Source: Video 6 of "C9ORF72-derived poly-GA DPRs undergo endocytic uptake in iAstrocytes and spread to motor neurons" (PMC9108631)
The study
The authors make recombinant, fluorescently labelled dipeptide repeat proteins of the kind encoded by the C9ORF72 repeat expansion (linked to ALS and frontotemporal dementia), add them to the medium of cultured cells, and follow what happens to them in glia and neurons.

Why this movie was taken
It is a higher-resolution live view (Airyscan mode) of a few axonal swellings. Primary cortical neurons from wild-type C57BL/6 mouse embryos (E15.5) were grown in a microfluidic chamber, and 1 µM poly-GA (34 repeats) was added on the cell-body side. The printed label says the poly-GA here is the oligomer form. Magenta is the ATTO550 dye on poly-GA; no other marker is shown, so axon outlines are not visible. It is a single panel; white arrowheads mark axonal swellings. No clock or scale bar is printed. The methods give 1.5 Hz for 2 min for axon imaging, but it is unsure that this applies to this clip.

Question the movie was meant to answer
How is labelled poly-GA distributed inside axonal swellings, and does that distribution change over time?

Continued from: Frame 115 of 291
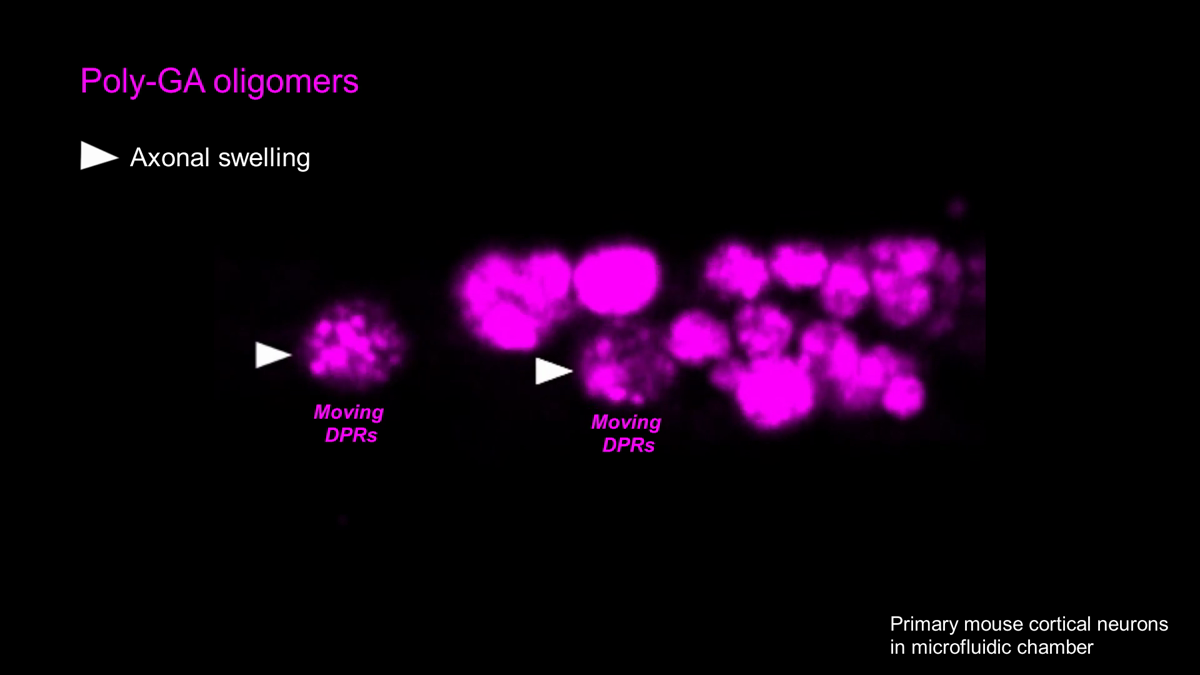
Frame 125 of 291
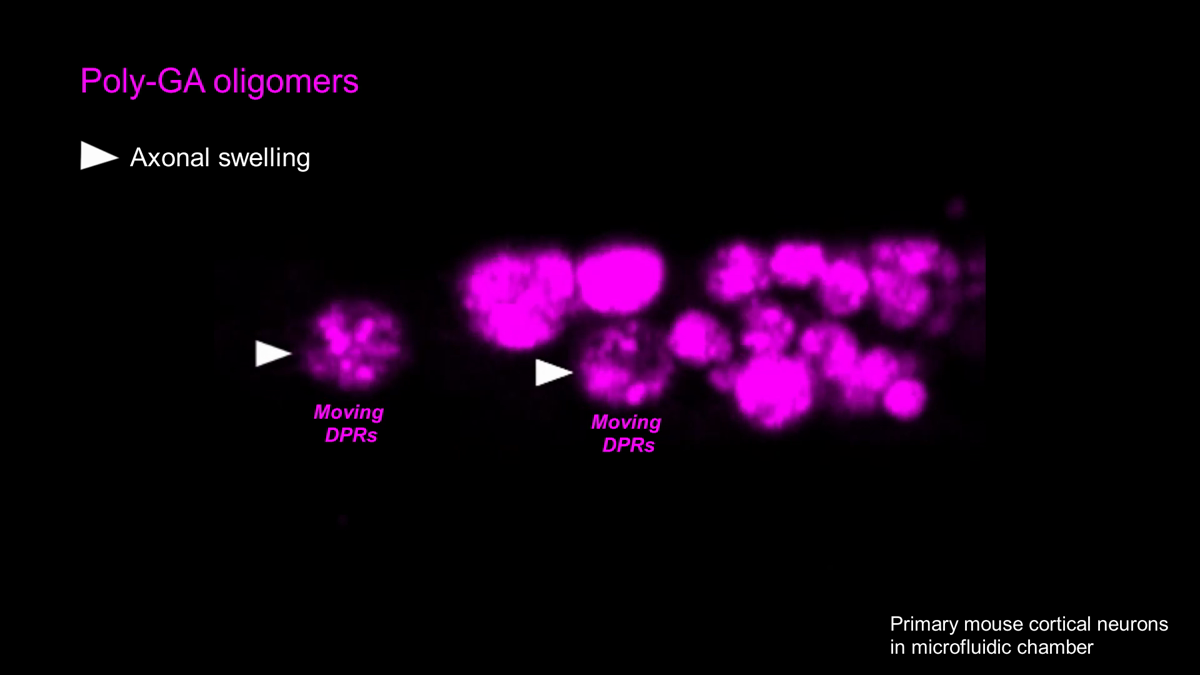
Poly-GA puncta repopulate the hazy side of the second arrowed swelling while the crowd nearest the arrowhead remains. A row of round puncta first lines the lower edge, then distinct spots appear in the opposite half within a frame or two, and later they thin to finer grains with a few spots left. This replays a stretch I described earlier, so it adds no independent evidence, but it sharpens one point: a focus shift of the whole swelling should have altered both sides together. Individual vesicles or assemblies moving sideways or in depth, beside a loosely trapped group, fit better.

The first swelling's puncta separate into round spots, briefly leave a dim patch on the arrowhead side, dim into haze, then regroup in short clumps, again without lasting fusion. In the large neighbour, the cleft above the lower mass closes and the mass broadens beneath shifting speckle, so its border remains changeable. The uniformly filled swelling shows no internal change.

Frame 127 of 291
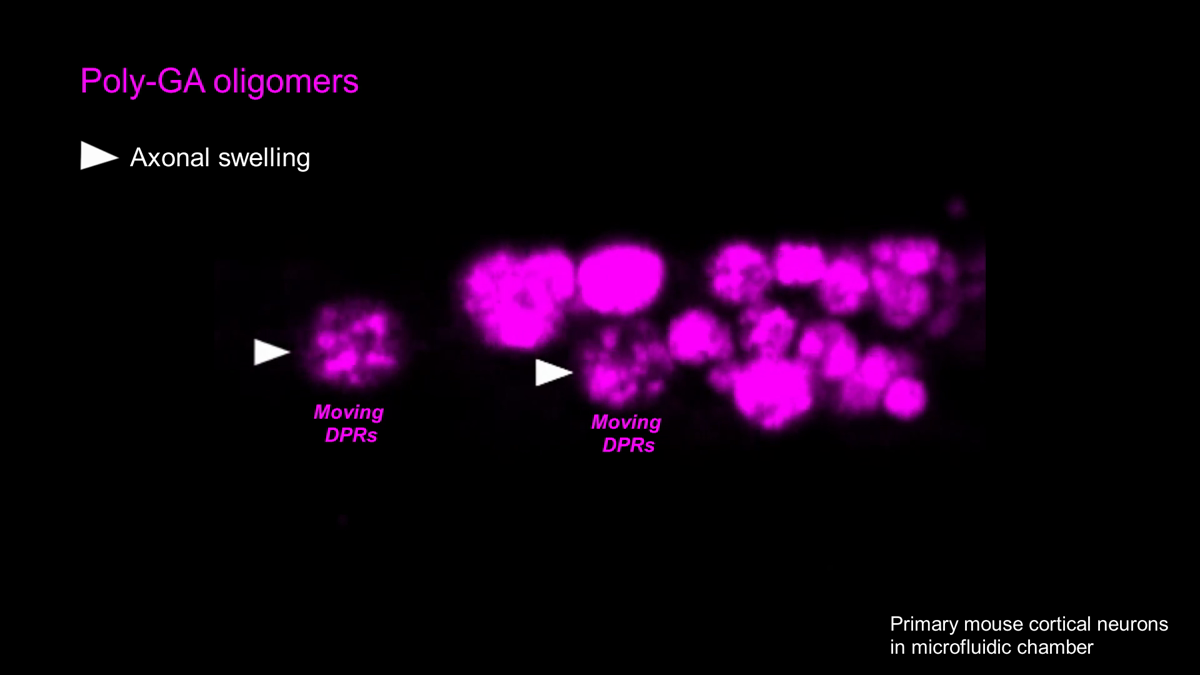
Poly-GA in the first arrowed swelling is almost completely rearranged in just two steps: its clumps give way to scattered puncta, with the brightest toward the arrowhead, and these are replaced by a lower cluster and a curved group opposite. Such fast mixing with no common direction fits discrete vesicles or assemblies jostling in a fluid interior, and means that I cannot follow individual puncta between views.

The second swelling changes less evenly. Its crowd nearest the arrowhead holds, while the round puncta farther along the lower edge stand out and then fade, and a few distinct spots remain in the opposite half. Weak local trapping still fits, with untrapped neighbours moving away or out of focus. In the large neighbour, the lower mass blends upward into the lobes as a small central gap appears, so its border again looks like shifting, overlapping puncta, although saturation leaves its core unreadable. As part of the replay, none of this is independent evidence.

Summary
Axons move cargo on microtubules and commonly swell where transport or the cytoskeleton fails. Poly-GA was offered on the cell-body side, so it probably reached these swellings by uptake and axonal transport, but neither step is shown. From frame 1, the two arrowed swellings hold many separate poly-GA puncta, probably vesicles or small assemblies. In a companion movie, similar poly-GA-filled swellings also take up LysoTracker, which favours acidic vesicles, though saturation there hides single puncta. The first swelling takes up a nearly new arrangement at every frame (frames 39 to 42, for example). The second mixes more slowly and keeps its lower side, nearest the arrowhead, about two to three times as bright as the far side for most of the pass; this loosens and re-forms around frames 49 to 55 and is gone by about frames 91 to 97. More heavily loaded neighbours also rearrange, whereas the uniformly filled swelling shows no internal change because its signal is largely saturated. Frame 98 repeats frame 1, and the file is one 97-frame recording shown three times. At 1.5 Hz it would last about 65 seconds, but that rate is uncertain.

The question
Poly-GA is distributed as discrete puncta in the arrowed swellings, and their arrangement changes continually. The movie answers this clearly for those two: compare frames 1, 39 and 66, with frames 1 to 5 showing step-by-step change. Frame 98 onward is replay and adds no independent evidence. Over the pass the first swelling dims by about a tenth and the second by about a seventh, while the crowded group does not, so local focus change or loss of label may add to any bleaching.

For the whole group the answer is partial. Several crowded swellings rearrange, but saturation hides the interior of the uniformly filled one. Focus changes may contribute, and most individual puncta inside swellings cannot be tracked. One faint punctum outside them can be (about frames 55 to 97): it moves a short way from the first swelling, stays nearly still, then drifts partly back without entering any swelling. The movie does not show whether puncta are membrane-bound, whether motors drive them, or whether poly-GA enters or leaves swellings.

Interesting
1. The arrowed swellings mix puncta without a shared direction, but only the second favours one side. Their interiors may be fluid, with weak local trapping in the second. In human neurons lacking JIP3, microtubules are bent and looped inside lysosome-filled swellings [PMC8748971], so disrupted tracks are plausible here. I am fairly sure of the mixing and the uneven placement, unsure of the cause. Faster volumetric tracking with tubulin and lysosome markers, plus ATP depletion, could separate diffusion from motor-driven motion.

2. The swelling above the crowded group's heaviest member shows a bright rim around a dim centre from about frame 36 to 46, and again for most of frames 52 to 68. An unlabelled organelle may exclude poly-GA, or the label may line a hollow compartment. My confidence that the dim centre is more than a chance gap is moderate; for its identity it is low. Membrane and mitochondrial markers, or correlative electron microscopy, could decide.

3. The large neighbour keeps a bright lower mass and right-hand lobe beneath and beside changing speckle throughout, though their borders shift. Heavier loading may slow exchange, swellings may overlap, or saturation may mimic a core. My confidence is low. Unsaturated imaging with photobleaching recovery in each region would test it.

